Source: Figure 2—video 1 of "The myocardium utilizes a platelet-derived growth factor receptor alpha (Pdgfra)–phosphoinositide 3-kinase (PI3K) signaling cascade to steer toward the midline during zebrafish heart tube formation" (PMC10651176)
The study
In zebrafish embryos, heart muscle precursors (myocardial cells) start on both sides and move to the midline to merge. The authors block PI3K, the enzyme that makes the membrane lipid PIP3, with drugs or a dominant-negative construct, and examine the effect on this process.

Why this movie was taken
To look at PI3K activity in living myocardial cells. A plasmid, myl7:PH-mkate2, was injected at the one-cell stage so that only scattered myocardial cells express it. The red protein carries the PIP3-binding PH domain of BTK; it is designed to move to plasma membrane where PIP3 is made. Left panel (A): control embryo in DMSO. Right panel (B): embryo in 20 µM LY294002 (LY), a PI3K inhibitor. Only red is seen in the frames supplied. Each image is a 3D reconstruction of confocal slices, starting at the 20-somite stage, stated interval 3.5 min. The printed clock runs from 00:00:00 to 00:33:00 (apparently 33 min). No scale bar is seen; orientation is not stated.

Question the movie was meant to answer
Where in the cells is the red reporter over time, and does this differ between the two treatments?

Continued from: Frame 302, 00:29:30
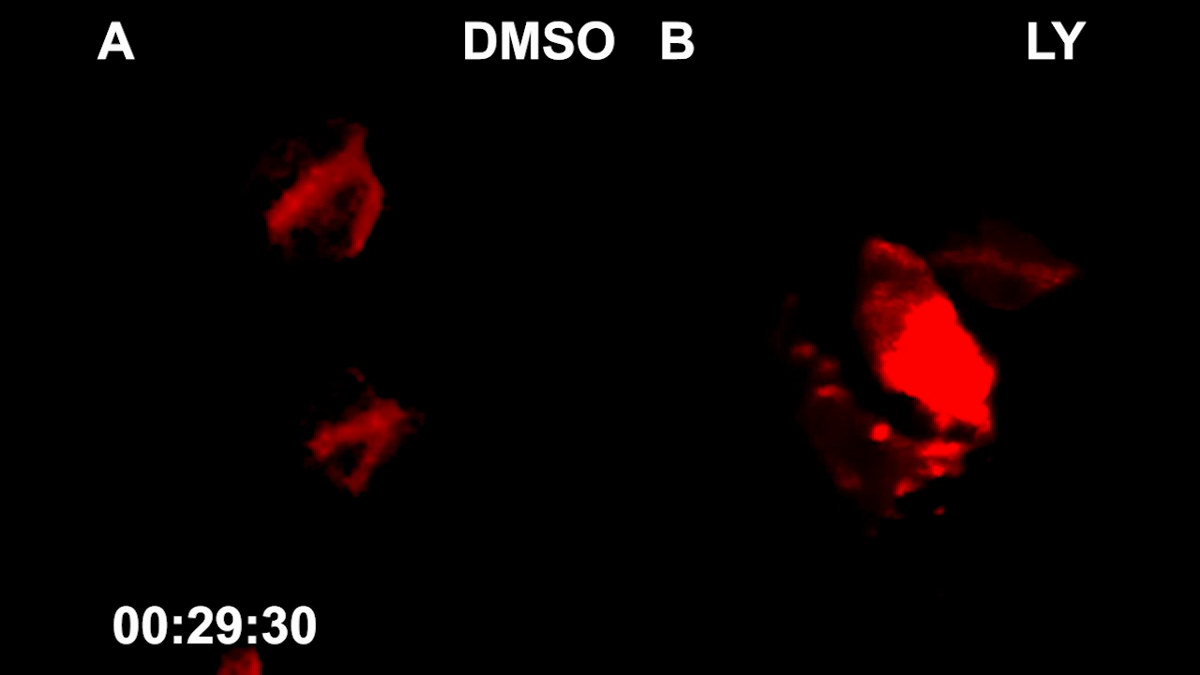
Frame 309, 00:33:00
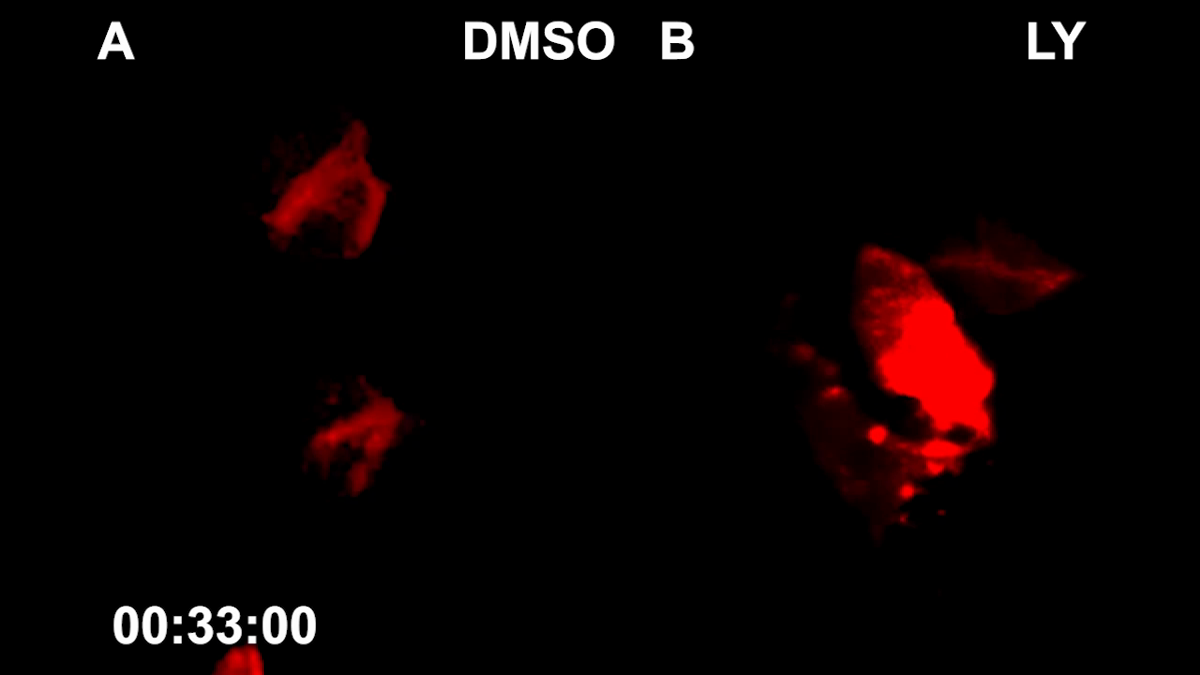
In the DMSO embryo, the myocardial cells keep reshaping their edges while staying almost in place, so probe-bearing outlines are changing without clear net migration. The upper cell or group lengthens its stub to over a third of its own width and gains small points on its outer edge and at the band's far end. The stub's persistence and lengthening strengthen the case for a protrusion, though probe there is only about half as bright as along the band. The dark gap beside the band partly fills. The lower one loses its closed triangle, and the hooked thread gives way to a short spur joined to the body, so the thread was not a stable filament.

In the LY embryo, the tapered cell keeps a sharp streak within a dim fill and a faint spike on its upper margin, and the part above the saturated signal stays grainy. A dim neighbour shows a faint tapering tail and a second compact, round spot beside the first. Edge extensions are therefore not unique to DMSO. Overall, outlines are more distinct in DMSO, consistent with PIP3-dependent membrane binding, but unequal expression, saturation and 3D overlap prevent proof.

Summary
Myocardial precursors move as cohesive sheets toward the midline to build the heart tube. In many migrating cells, PI3K makes membrane PIP3, which recruits PH-domain proteins and promotes actin-driven protrusion; PH-mkate2 should therefore mark PIP3-rich membrane and become cytosolic when PI3K is blocked. Each embryo is shown as twelve volumes about 3 min apart.

In the DMSO embryo, the two labelled cells or groups begin mottled (00:00:00). Their total signal stays nearly constant while probe gathers into bands and rims around probe-poor centres, blurring at 00:17:00 and clearing again. The upper group bears a point at one corner from 00:17:00, which lengthens into a stub by 00:33:00; the lower one ends with a short spur. Both shift the same way by at least the lower group's width. If that is one cell of roughly 20 µm, the shift is faster than the 0.19 µm/min medial movement reported for wild-type cardiomyocytes (PMC5298878), so much of it is probably drift or tissue movement.

In the LY embryo, labelled cells make about half of their sideways shift before 00:07:00, then slow and nearly stop after 00:26:30. The brightest cell stays largely saturated. The tapered cell broadens and keeps a lengthwise streak and bright tip. Dim neighbours gain round spots by 00:33:00.

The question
Partly. In the DMSO embryo, probe increasingly lies along edges and bands. The upper group's outlines are clear at 00:13:00 and from 00:19:30 to 00:29:30, and less so at 00:33:00; the lower group's rim is clearest at 00:07:00 and returns at 00:29:30. The stub is dimmer than the band, so protrusions show no special enrichment. In the LY embryo, the part above the saturated signal is grainy without a continuous rim (00:17:00 to 00:33:00), as cytosolic probe would look. This agrees with PI3K-dependent membrane recruitment. However, the tapered LY cell always shows edge or line signal, and DMSO outlines could be cytoplasm around nuclei. Saturation, mosaic expression, 3D overlap and one embryo per treatment prevent a firm comparison, and no membrane marker is shown.

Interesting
1. The DMSO stub and spur both point the way their groups shift (00:33:00). They could be front protrusions of a polarised tissue. Low to moderate confidence, since the midline's direction is unknown. In the study's membrane-marker movie, LY cells also extend thin protrusions, so direction rather than presence is the useful measure. Test: co-label membrane and F-actin, mark the midline, and score protrusion angles in both treatments.

2. LY neighbours carry compact spots that become rounder from 00:17:00 to 00:33:00, some apparently separate from cell bodies. They could be swollen endosomes, blebs or dying-cell fragments; LY294002 can also inhibit other kinases, including mTOR. Moderate confidence in the spots, low in their cause. Test: Rab5, Rab7 and annexin V markers, a selective class I inhibitor, and an untargeted mKate2 control.

3. The tapered LY cell shows a lengthwise streak from 00:07:00 to the end, sharpest from 00:26:30 as the cell broadens. It could be a membrane fold, a cell contact or residual PIP3. High confidence that it lasts, low in its identity. Test: single optical slices with a membrane marker, and a PH mutant that cannot bind PIP3.

